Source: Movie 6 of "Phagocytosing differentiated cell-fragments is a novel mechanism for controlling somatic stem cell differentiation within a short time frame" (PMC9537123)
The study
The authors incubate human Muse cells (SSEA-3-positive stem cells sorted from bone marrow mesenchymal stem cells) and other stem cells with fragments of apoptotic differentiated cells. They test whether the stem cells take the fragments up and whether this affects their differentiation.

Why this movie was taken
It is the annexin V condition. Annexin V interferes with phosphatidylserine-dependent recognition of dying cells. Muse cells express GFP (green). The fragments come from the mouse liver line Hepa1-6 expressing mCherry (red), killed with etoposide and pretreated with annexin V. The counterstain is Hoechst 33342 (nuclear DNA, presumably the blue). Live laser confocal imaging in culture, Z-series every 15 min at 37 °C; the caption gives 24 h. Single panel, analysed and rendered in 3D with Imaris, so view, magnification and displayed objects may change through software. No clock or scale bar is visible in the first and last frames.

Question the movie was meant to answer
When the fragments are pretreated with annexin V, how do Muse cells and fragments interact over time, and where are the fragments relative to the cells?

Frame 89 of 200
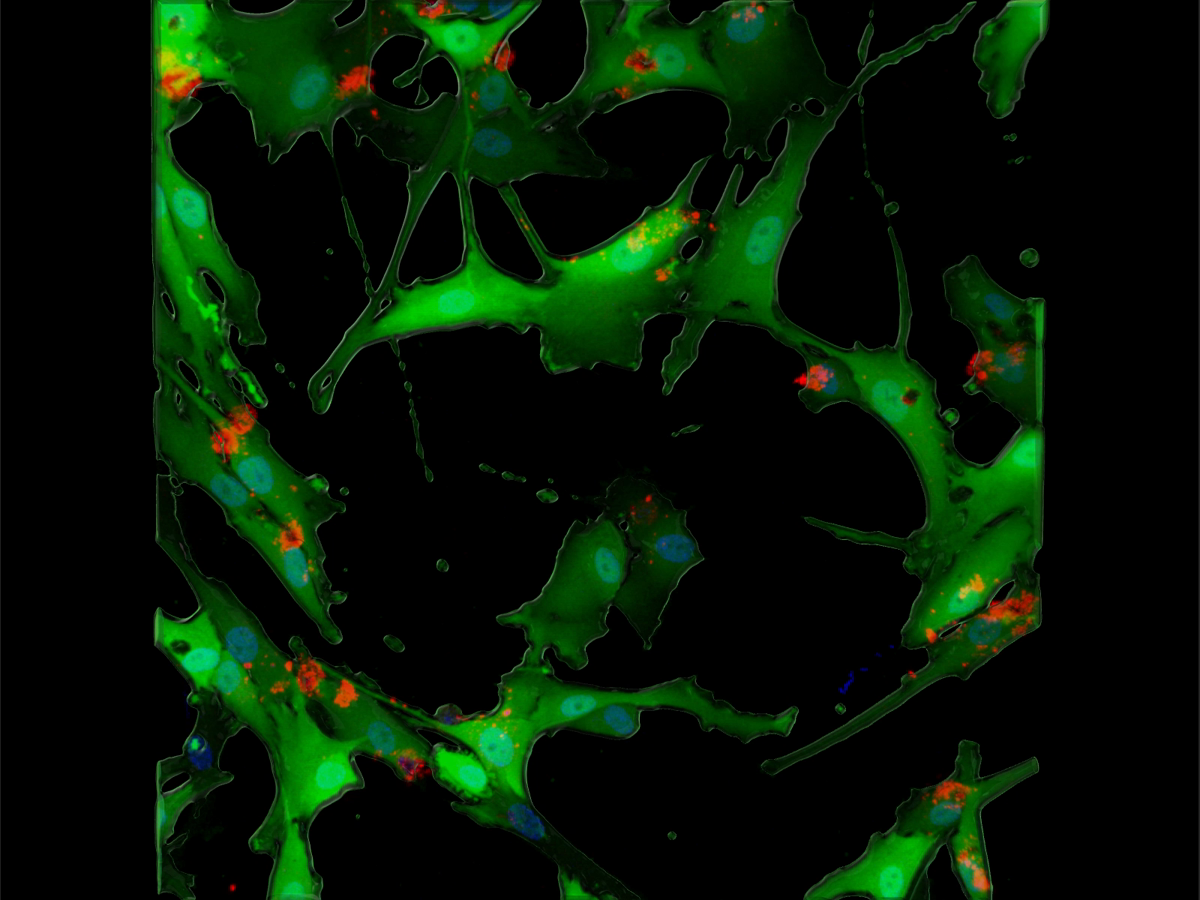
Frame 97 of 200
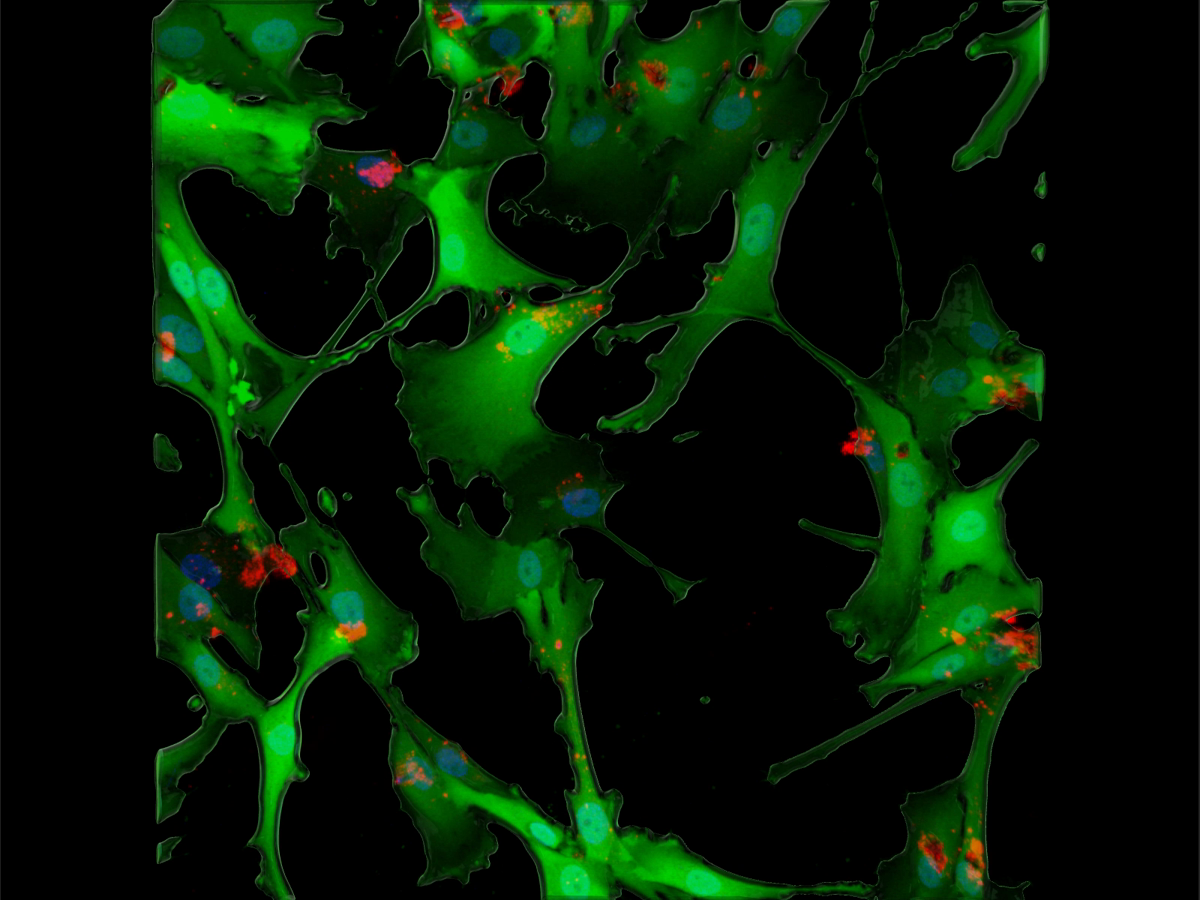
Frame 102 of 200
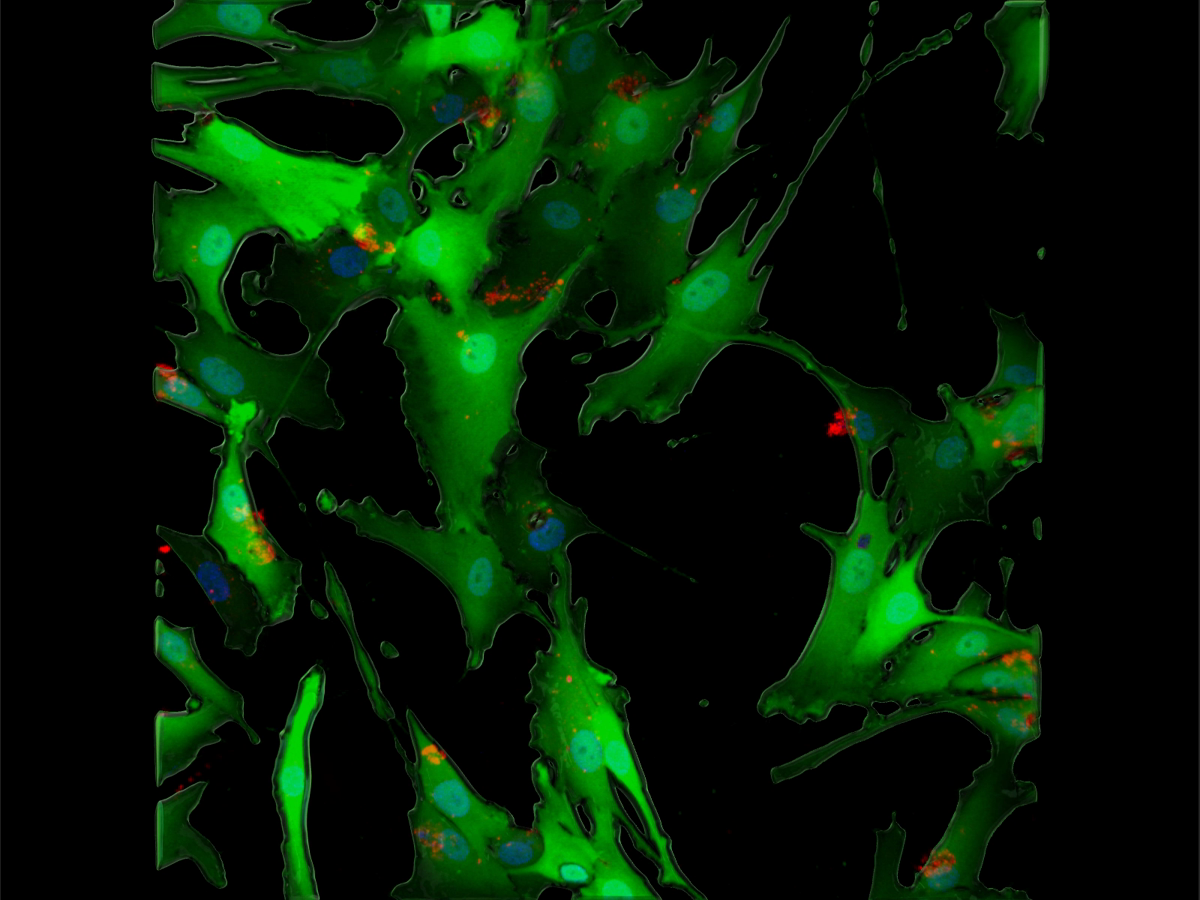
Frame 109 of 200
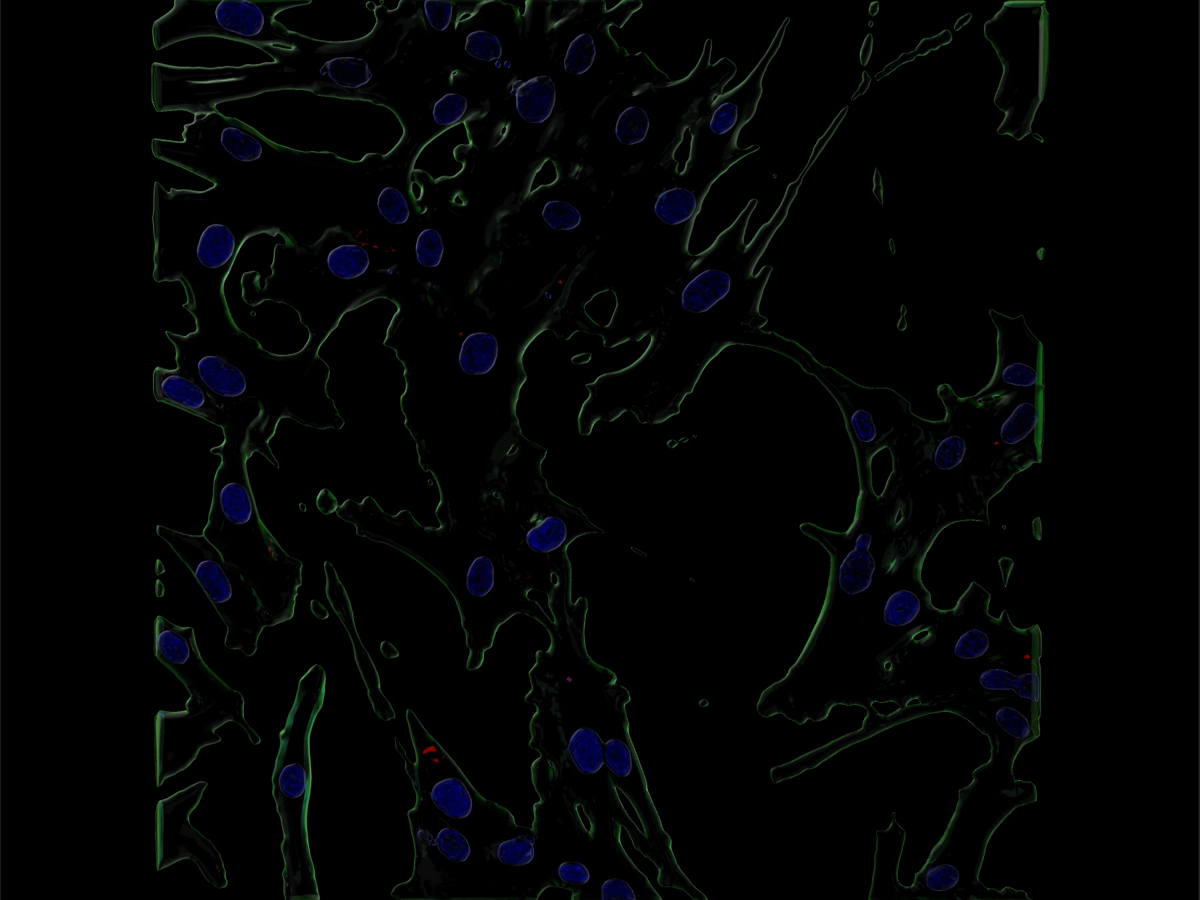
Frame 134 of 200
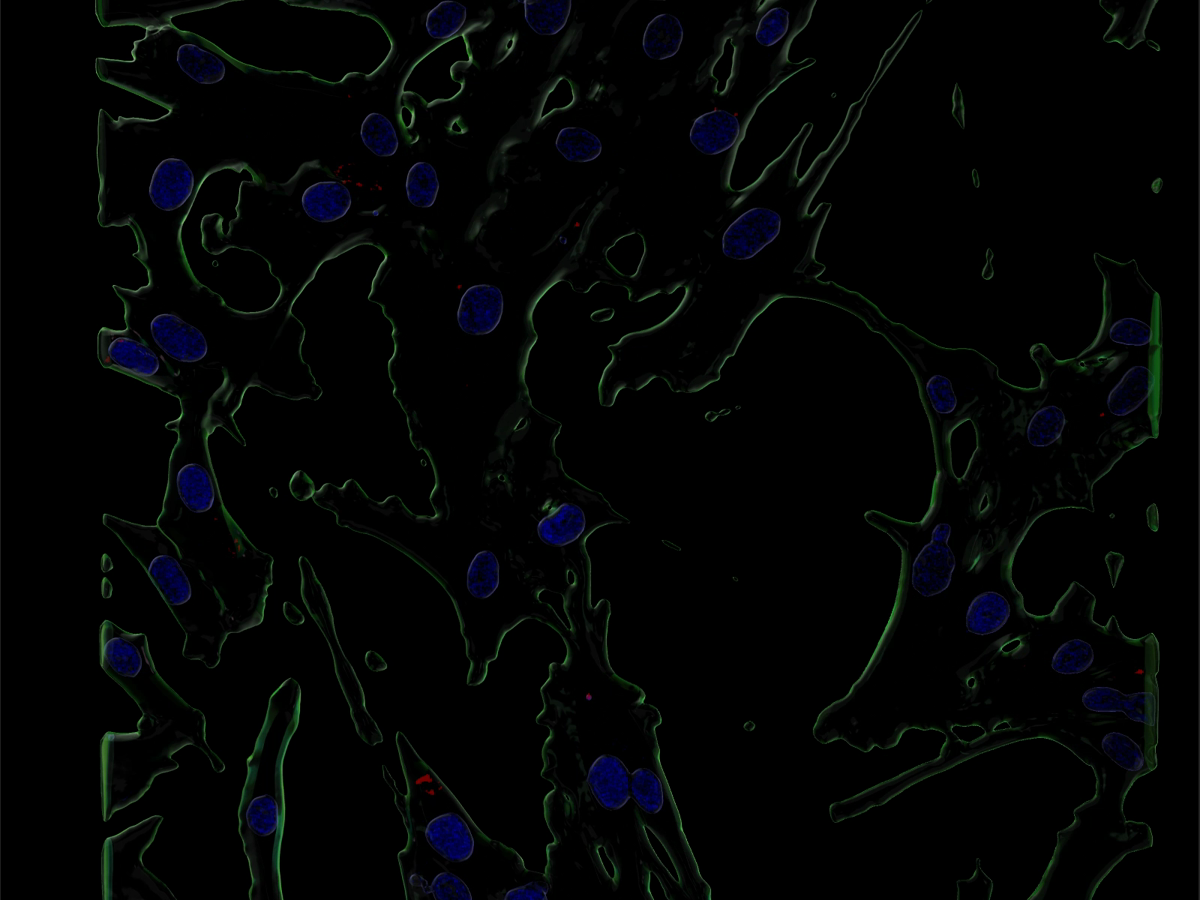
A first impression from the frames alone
The change of rendering may sort cargo by depth: a prominent clump vanishes while small specks beside nuclei survive. Seen: between frames 108 and 109 the cells stay fixed, but prominent mCherry clumps such as the one at the right-hand cell margin disappear, while some smaller specks near nuclei remain with the nuclei and cell outlines. A simple brightness cut would be expected to spare the prominent clump. Inference: if this is a clipping plane near nuclear height, the missing clumps lie above or below it, probably on the cell surface, while the survivors lie at nuclear depth. Opacity or edge-weighted rendering could produce a similar result.

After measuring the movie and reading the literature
Red clumps vanish by software filtering, not depth
When the movie switches to its outline view, 39 of 49 red clumps of dead-cell material disappear because the display of the red channel changed, not because the picture was cut at the height of the nuclei, and the one companion movie opened shows no such loss.

Stem cells were offered red fragments of dead liver cells pretreated with annexin V, which masks an 'eat-me' signal. At the last time point the movie switches from full colour to an outline view. The first reader saw conspicuous red clumps vanish while specks near nuclei remained, and suspected a cut at nuclear height. The raw depth stacks, which would settle each clump's position, are not available.

The loss is real: 39 of 49 clumps leave no red at all while the cells stay still, and red area falls from 4776 to 214 pixels. The named right-hand and left-edge clumps, among the brightest, are gone. The other half does not hold as a rule: only 5 of 29 objects within 5 pixels of a nucleus survive, and survivors lie farther from nuclei than lost red.

A depth cut is not supported. Of 44 nuclei, 40 match by threshold and the other four are visible by eye. Side views show whole nuclei and full-thickness cells. Fig 6A's orthogonal slice, through what looks like the named clump, puts it beside the cell and overlapping its depth. Against this, outlines cover only 88% of cell boundary, against 99% in Movie 2; the gaps are mostly faint or overlapping edges, and a lower threshold recovers 96%.

Two things predict what remains. Off the cells, none of 142 brightest red pixels survives, against about 184 of 222 over cells. Over the cells, dim red is lost and bright red kept, almost regardless of how much green lies there. This resembles a mask plus a threshold; the actual operation is inferred. It fits the paper's statement, made for Movie 2, that only fragments taken up were visualised, and Fig 6B is this filtered view. But loss over a cell does not show that a fragment was outside it: 20 of 28 clumps fully ringed by GFP are lost.

The companion Movie 2 keeps 105 of 105 clumps through a similar switch, so this one pair is not displayed alike. Nuclei with red nearby go from 27/45 to 6/45 in Movie 6 and from 33/47 to 38/47 in Movie 2. The annexin V view may therefore overstate the difference. A real difference probably remains, since stricter counts before the switch also favour Movie 2. I cannot say whether the published 14% was counted this way. Red over GFP also halves at frame 102 without a known cause.

The nearest opened work, PMC4669813, separates bound from engulfed cells experimentally rather than by display. The deciding test is one documented three-dimensional mask applied to both raw stacks.

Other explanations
1. Clipping plane near nuclear height (first reader): under 5%. For: bright clumps vanish, some specks stay; 4-12% of outline not recovered. Against: nuclei kept, side views whole, Fig 6A depth overlap, survivors not nearer nuclei.
2. Red intensity threshold alone: about 10%. For: it is the best single predictor (AUC 0.89) and explains most loss over GFP. Against: 0/142 of the brightest off-GFP pixels survive. Displayed red is blended with GFP, so off-GFP and over-GFP values are not strictly comparable.
3. Opacity or edge-weighted rendering: about 10%. For: green and nuclei become edge-like; blue mean fades from 4.15 to 2.71 over frames 102-108. Against: the similar outline view of Movie 2 keeps 105/105 clumps, though identical settings are not shown.
4. Biological change at the switch: excluded; cells do not move.
5. The lost clumps sit on the cell surface: possible for many, untested. Fig S15D legend reports surface fragments after annexin V for another cargo. Intensity explains loss over GFP without it.

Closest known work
PMC9537123 (source, passages and figures opened): same data; Fig 6A/B plots the field before and after analysis. Left over: the 39/49 loss, its dependence on intensity and GFP, and the contrast with Movie 2's 105/105.
PMC4669813 (opened, passages): separates tethered from internalised apoptotic cells in macrophages by trypsin/EDTA and confocal microscopy. Same bound/engulfed distinction, but done experimentally, in other cells; annexin V did not reduce Gas6 or Protein S binding there.
PMC7461560 (opened, passages): fibroblasts attach to and take up PS-exposing melanosome clusters, with time-lapse imaging; annexin V is a stain there, not a blocker. No rendering filter described in the passages read.
PMC4669715, PMC7448217 (abstracts in search results only, not opened): tethering and engulfment of apoptotic cells.
Five searches in all, none aimed at this specific software asymmetry beyond the first; absence from print is not established.

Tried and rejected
Clipping plane. Brightness alone (0/142 brightest off-GFP pixels survive). Nearness to nuclei as survival rule (AUC 0.36). Movement at the switch (0.2 px). My own first claim that survival climbs with the amount of GFP: withdrawn as mostly intensity after stratifying. Uniform red gain change at frames 101-102: off-GFP red percentiles are steady, cause still open. Positive control: the same clump test scores 105/105 retained in Movie 2. Limits: rendered, blended, compressed two-dimensional pixels; one field per condition.

